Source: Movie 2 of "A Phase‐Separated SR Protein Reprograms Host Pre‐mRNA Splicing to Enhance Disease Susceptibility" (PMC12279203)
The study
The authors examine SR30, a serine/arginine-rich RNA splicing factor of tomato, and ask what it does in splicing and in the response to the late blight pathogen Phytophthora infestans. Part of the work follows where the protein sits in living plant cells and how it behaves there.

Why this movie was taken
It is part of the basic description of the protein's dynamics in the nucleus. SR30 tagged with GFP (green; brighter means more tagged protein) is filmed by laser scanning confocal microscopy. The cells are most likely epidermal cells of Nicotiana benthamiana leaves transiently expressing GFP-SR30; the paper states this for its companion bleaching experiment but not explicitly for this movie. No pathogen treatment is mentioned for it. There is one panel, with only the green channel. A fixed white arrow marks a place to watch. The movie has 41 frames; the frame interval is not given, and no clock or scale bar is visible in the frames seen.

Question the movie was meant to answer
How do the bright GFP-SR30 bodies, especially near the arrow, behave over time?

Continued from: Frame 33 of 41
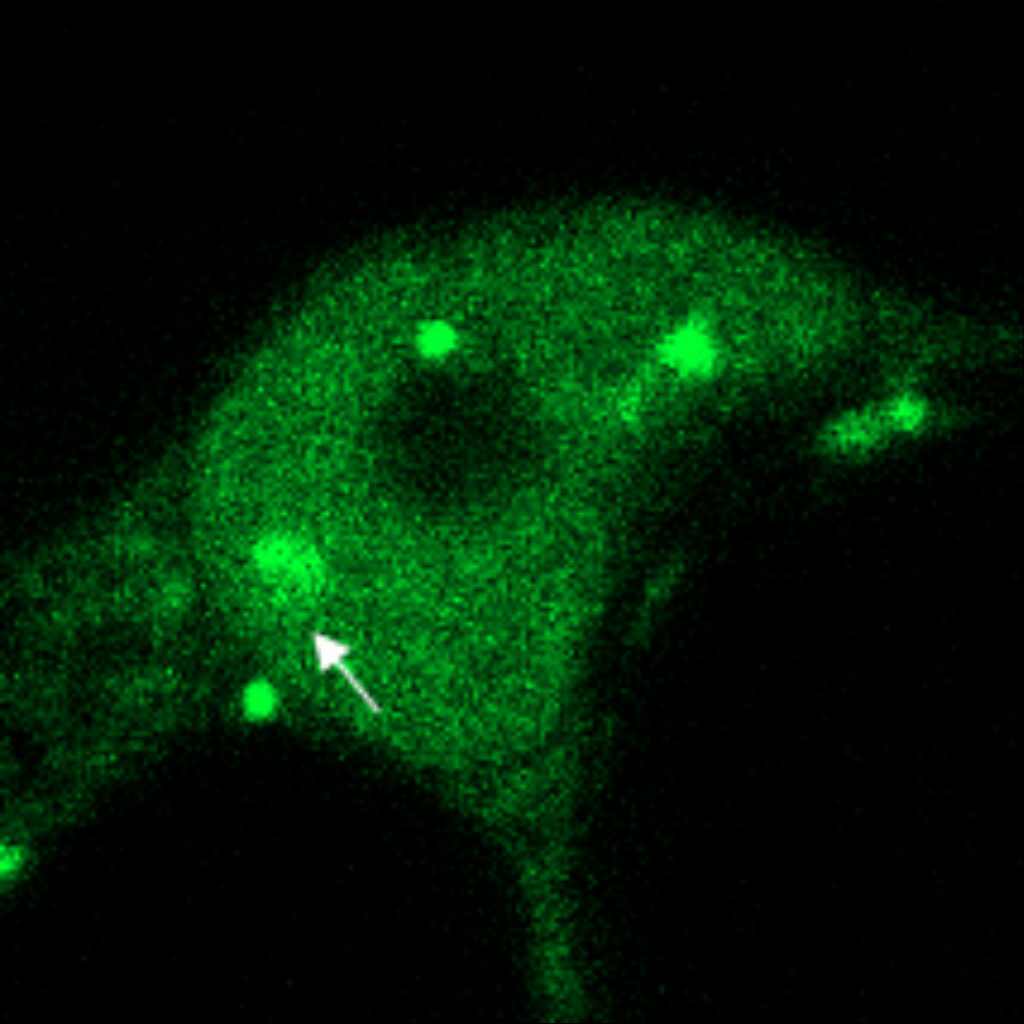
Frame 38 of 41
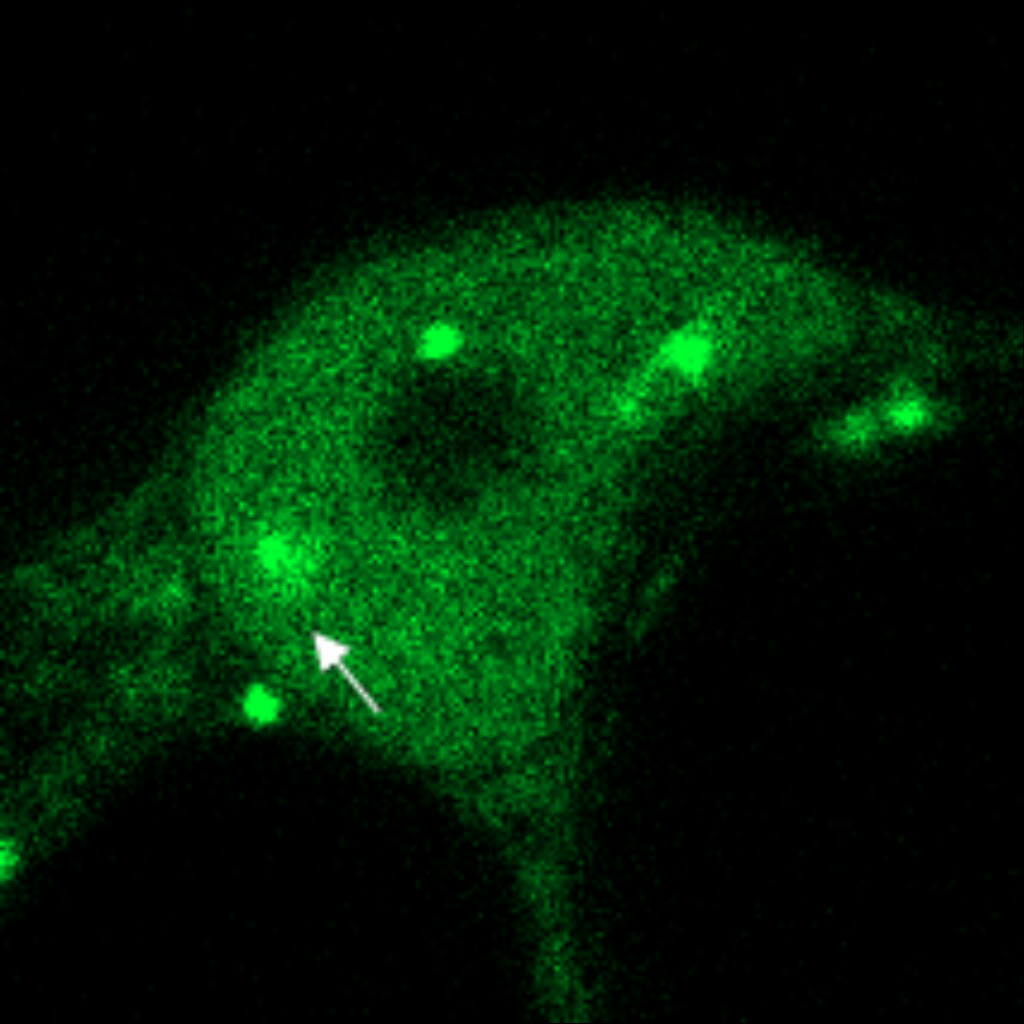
The arrowed SR30 body stays single and weak, extending the gradual decline of its bright core rather than starting a new one. It is compact and slightly elongated at frame 35, a small core in a diffuse halo at frame 36, fuller at frame 37 and pale again at frame 38. The small lobe does not return. A completed fusion should leave a larger, sharply bounded body, so coalescence alone explains this poorly. The partial recovery at frame 37 fits a body hovering at the edge of the optical section, and the nucleolar disc, now about a third smaller in area than at the start, supports a continuing slow change of depth. The core stays in place, however, and loosening with gradual loss of SR30 to the nucleoplasm would look similar. Released protein would be hard to detect in so large a pool.

Across the nucleolus, the bridge is clear again at frames 37–38 with both ends in place, which supports a lasting, tethered link only intermittently in focus. The body beside the nucleolus and the one just outside the nucleus remain bright and nearly still.

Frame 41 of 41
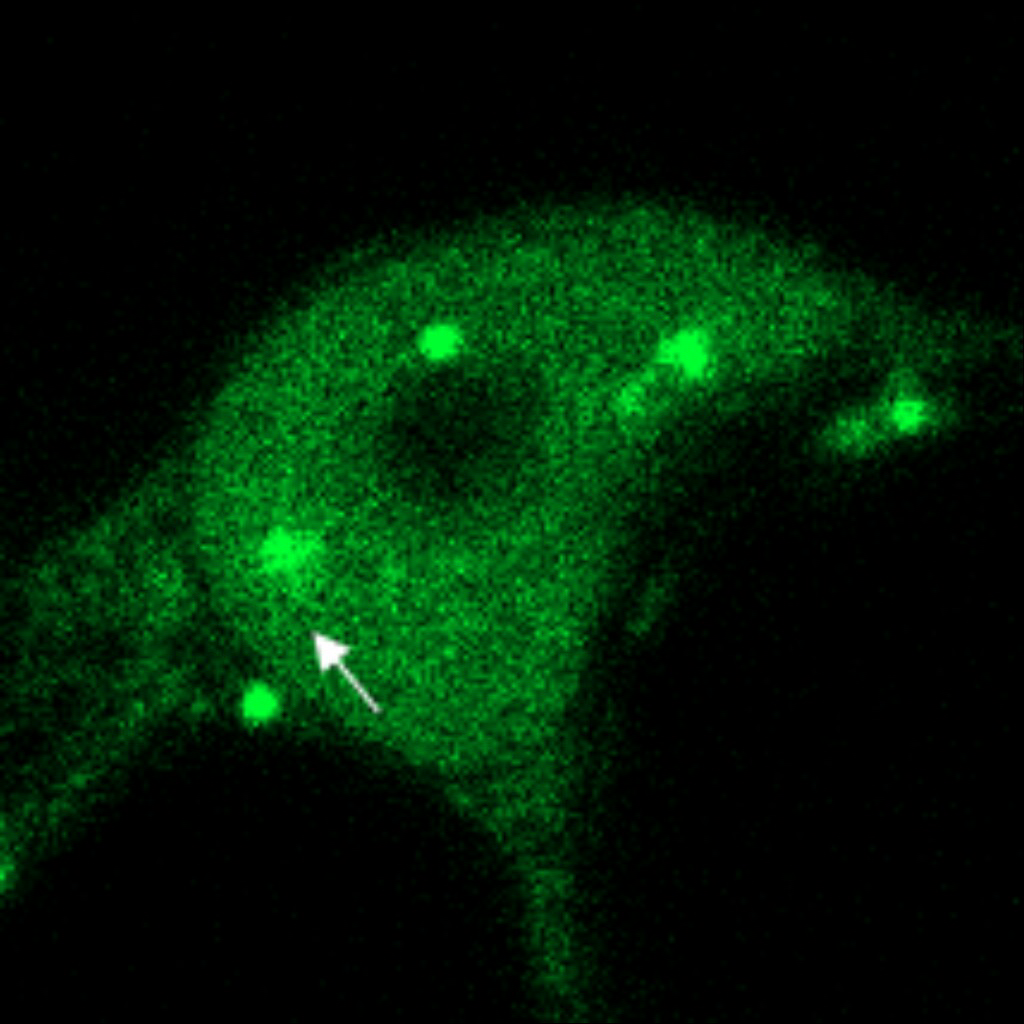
The arrowed SR30 body ends the movie as one soft-edged mass. Its small core carries a faint skirt toward the nucleoplasm at frame 39, then broadens into a fuller but still ragged body by frames 40–41. The paling therefore levels off without disappearance, which weakens steady dissolution; a body near the edge of the optical section, or one in balance with the nucleoplasmic pool, fits better.

The separate small lobe has been absent since frame 22, so the lasting change is from two lobes to one. Coalescence could produce this, but no clear inward flow, growth or rounding was seen. The bright core ends at about a third of its area in frame 1, while the nucleolar disc has narrowed by more than a third, so loss of the lobe from focus is a strong alternative, and loss to the nucleoplasm remains possible.

The other nuclear bodies keep their places, and the link across the nucleolus persists as a faint, patchy strand. Overall, SR30 bodies look anchored yet able to change outline; their internal exchange needs the bleaching experiment. In the cytoplasm, the outermost body slips outward at frame 41, almost out of view.

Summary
SR30, a splicing factor, is split between a dilute nucleoplasmic pool and dense bodies resembling the speckles in which plant SR proteins typically gather. The probable nucleolus stays largely free of it throughout. Such bodies are thought to store or supply splicing factors near transcribing genes, but this movie does not measure splicing or exchange.

The large body by the arrow starts lobed (frame 1). A notch between its lobes comes and goes through frame 19 while the lobes keep roughly the same spacing and the small one slowly dims. It then fades over frames 20–21 without visibly sliding inward. One mass remains; its bright core shrinks gradually over the movie to about a third of its starting area and is still ragged at frame 41. The other main nuclear bodies hold their positions, probably tethered by chromatin or RNA; the one beside the nucleolus becomes larger and rounder by frame 23. Meanwhile the dark nucleolar disc loses more than a third of its area inside an unchanged nuclear outline, which suggests that the optical section drifts slowly in depth. Outside the probable nucleus, the outermost body moves back and forth along the vacuole edge, then mostly outward, consistent with cytoplasmic motion. Real times are unknown because the frame interval is not given.

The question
The movie answers this partly. The nuclear GFP-SR30 bodies stay in place but change outline and apparent brightness. The arrowed body goes from two lobes (frames 1, 10 and 19) to one mass (frames 22–41). The authors' legend presents this as fusion of two nuclear condensates, and the outcome allows it. In simulations of nucleoli, the chromatin network holds back such merging (PMC8613291), so slow fusion would be plausible. But no clear inward flow, lasting growth or rounding into a bright sphere supports it; the bright core shrinks instead. Loss of the lobe from the drifting optical section, or release of SR30 into the nucleoplasm, fits at least as well. No clear splitting is seen. This movie therefore shows anchored bodies of variable shape, but does not establish that they are liquid. In the companion bleaching movie, one GFP-SR30 body regains roughly two-thirds of its starting brightness in place, so SR30 can exchange with the nucleoplasm; that does not show that two bodies merge.

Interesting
1. The body across the nucleolus has a weak neighbouring patch from the first frames; the patch is more distinct by frame 23, and a bridge between them, visible from about frames 20–22, varies in strength through frame 41. They may share chromatin or RNA, or be one structure coming into focus. Confidence is moderate that they are linked, low on the cause. Test with fast z-stacks, labelled chromatin and transcription inhibition.

2. The rod-like body outside the nucleus is continuous at frame 1 and waisted by frames 8–16. The end nearer the nucleolus starts brighter, but by about frame 15 the far end is the brighter one, and at frame 41 the two ends are almost separate. It could be a plastid turning or rearranging internally, two touching bodies at different depths, or an SR30 assembly. Confidence in the change is high, in its identity low. Test with chlorophyll imaging, a plastid marker and untransformed cells.

3. A round body just outside the probable nucleus barely moves while the outermost one travels. It may be held at the nuclear envelope or sheltered from streaming. Confidence is moderate in the difference, low in the mechanism. Test with envelope and actin markers, plus actin disruption.

